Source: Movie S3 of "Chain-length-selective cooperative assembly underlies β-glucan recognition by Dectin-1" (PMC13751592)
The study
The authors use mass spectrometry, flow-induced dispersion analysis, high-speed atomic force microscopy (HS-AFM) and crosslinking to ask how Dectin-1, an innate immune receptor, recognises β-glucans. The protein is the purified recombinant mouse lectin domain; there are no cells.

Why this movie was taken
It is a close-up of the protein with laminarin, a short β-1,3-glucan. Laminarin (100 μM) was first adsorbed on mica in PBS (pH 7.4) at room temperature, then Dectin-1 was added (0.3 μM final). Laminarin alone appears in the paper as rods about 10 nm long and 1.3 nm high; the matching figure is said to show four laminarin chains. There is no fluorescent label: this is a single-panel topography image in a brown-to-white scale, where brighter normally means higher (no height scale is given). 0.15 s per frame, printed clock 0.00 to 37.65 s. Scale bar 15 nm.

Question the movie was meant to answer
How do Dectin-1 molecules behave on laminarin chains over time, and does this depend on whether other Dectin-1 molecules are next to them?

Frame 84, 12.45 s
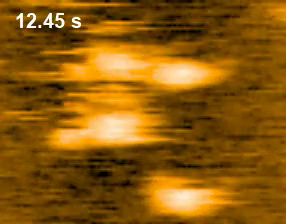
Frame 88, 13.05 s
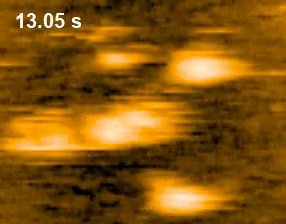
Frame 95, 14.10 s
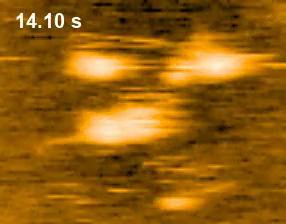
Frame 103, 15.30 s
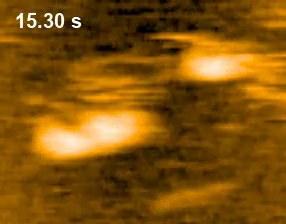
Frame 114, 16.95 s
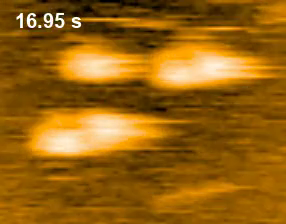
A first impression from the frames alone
One glucan site switches from sub-second cycling to continuous occupancy that lasts to the end. Seen: the upper right rod is bare many times in the first 12 s (5.25, 6.45, 7.50, 8.55, 11.25 s) and nearly empty at 12.00 s. From about 12.15 s protein is present there in every sheet and in every interval covered by the notes, through the merger at 20.70 s to 37.65 s. The summary counts about 17 s for the merged cluster, but occupancy of this chain runs for about 25 s and begins before the merger. Inference: a single fixed off-rate does not easily give this history. The chain may cross a domain-number threshold after which neighbours replace lost domains. The glucan may change conformation or gain a second strand, or some protein may become stuck or denatured on mica. The switch is a single event, and scan quality also changes near this time.

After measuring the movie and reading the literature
Long protein stay on one sugar rod
One of four sugar rods starts covered by protein, flickers for about seven seconds and is then covered again for at least 8 and probably about 20 seconds, much as the paper's result on mutual stabilisation would allow, so it is not a one-way switch.

What could not be tested comes first. The movie cannot show how many molecules sit on the rod or whether they would wash off, and the tip force is not reported. The mechanism is therefore inference. The paper's own figure for this experiment, Fig. 8C-D, could not be opened; only its legend was read.

The claim is that one laminarin rod passes at about 12 s from rapid binding to permanent cover. One of four rods does show a late long stay, but not a one-way switch. It is already covered when the movie starts and for 4.95 s, then flickers with visits of 0.33 s and gaps of 0.36 s on average, then is covered again. Two changes fit the trace clearly better than one.

The length of the late stay is also less certain than claimed. It is clean for 8.4 s. At 20.70 s neighbouring protein jumps 9-10 nm and overlaps the near half; the bare left rod is not seen again at its old place. The far spot stays until 31.8 s, about 20 s in all, after which the far end dips below threshold four times.

One measurement speaks against a clean biological onset: image noise and streaking rise close to 12 s. I do not think this causes the switch, because streaking was equally low during the first held stay and because the lower rod moves the other way, from 79% to 42% cover, and keeps blinking.

The best account, about 70%, is the authors' own: a lone molecule leaves in 0.44 s, a neighboured one can stay about 5 s, and replacements keep the rod covered. Lobes do arrive and leave during the stay. A simple model makes the clean 8.4 s ordinary (42-93% of rods), but a 20 s cover rare in three of four versions (1-6%) and 23% in the most favourable. The middle rod, covered throughout, is also hard for it. A slow-leaving or stuck species thus remains a real rival, and the protein-alone control has a few stationary spots.

The one comparable movie shows long stays too: 5 of 13 sites reach about 10 s or more, and at least 10 of 13 have a later separate visit. This supports long but ending stays, not the exact history.

A glucan change was proposed by a reviewer and left open; nothing here tests it. Cooperative assembly on laminarin was known, and cofilin on actin is a similar case. What remains new is one rod's time course, n = 1.

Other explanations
1. A slow-leaving species, or protein stuck or damaged on the rod or mica: about 17%. For: model runs are rare, the middle rod never empties, and the protein-alone control has a few stationary spots (Fig. S1). Against: the first stay here ended fully; the late protein changes lobes and moves inward. Untested: no wash-out.
2. Scanning or tip change: about 8% as the cause of the onset. For: noise and streaking rise near 12 s; the tip can remove weakly held protein more than strongly held protein in another system. Against: streaking was just as low in the first held stay (1.85) as in the cycling period (1.83), line noise then was only slightly higher, so low noise does not mean cycling; the lower rod goes the opposite way (covered 79% in frames 34-81, 42% in 82-138, 37% in 98-220, median visit 0.15 s) and still blinks after the switch. More bound and moving protein may itself raise streaking. Tip force and setpoint are not given.
3. Change in the rod (conformation or extra strand): about 5%. Raised by reviewer 1 and left open by the authors. A covered rod cannot be inspected. The second chain or its protein arrives 8.5 s after the onset, so cannot start it, but may help later.
4. Another rod's protein counted as this one's: explains part of the claim after 20.70 s, not 12.15-20.55 s.

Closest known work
Nearest: PMC13751592 (opened; source paper). Same molecules, same short and long stays with neighbours. Left as new: only the time course of one rod (on - cycling - on), n = 1.
PMC7915573 (opened in passages; review): Dectin-1 lectin domain forms oligomers on laminarin cooperatively, Hill coefficient about 3; no single-rod time course.
PMC4337605 (opened in passages): cofilin on actin by HS-AFM; single cofilin-rod molecules bind transiently, clusters grow; the polymer change is measured there, not here.
PMC7496922 (opened in passages): tip scanning removes streptavidin held at one point more than at two; a method warning, different molecules.
PMC11296705: search listing only, not opened.

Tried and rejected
'No scan-quality change at 12 s' - rejected by the explicit test: noise and streaking rise. Middle-rod blob width was uneven over time (right half-width 33, 39, 49, 46, 41, 39 px), rising before and at the switch; it is confounded by extra protein on that rod but cannot be excluded as a trailing effect. Single switch - rejected, two changes fit better. Duplicate frames - none. First S2 analysis counted rods and edges as protein; replaced by a check. First-draft S2 durations used a too long frame interval and '11 of 13 emptied' was miscounted; corrected. Display name for Fig. 8 tried and not available.

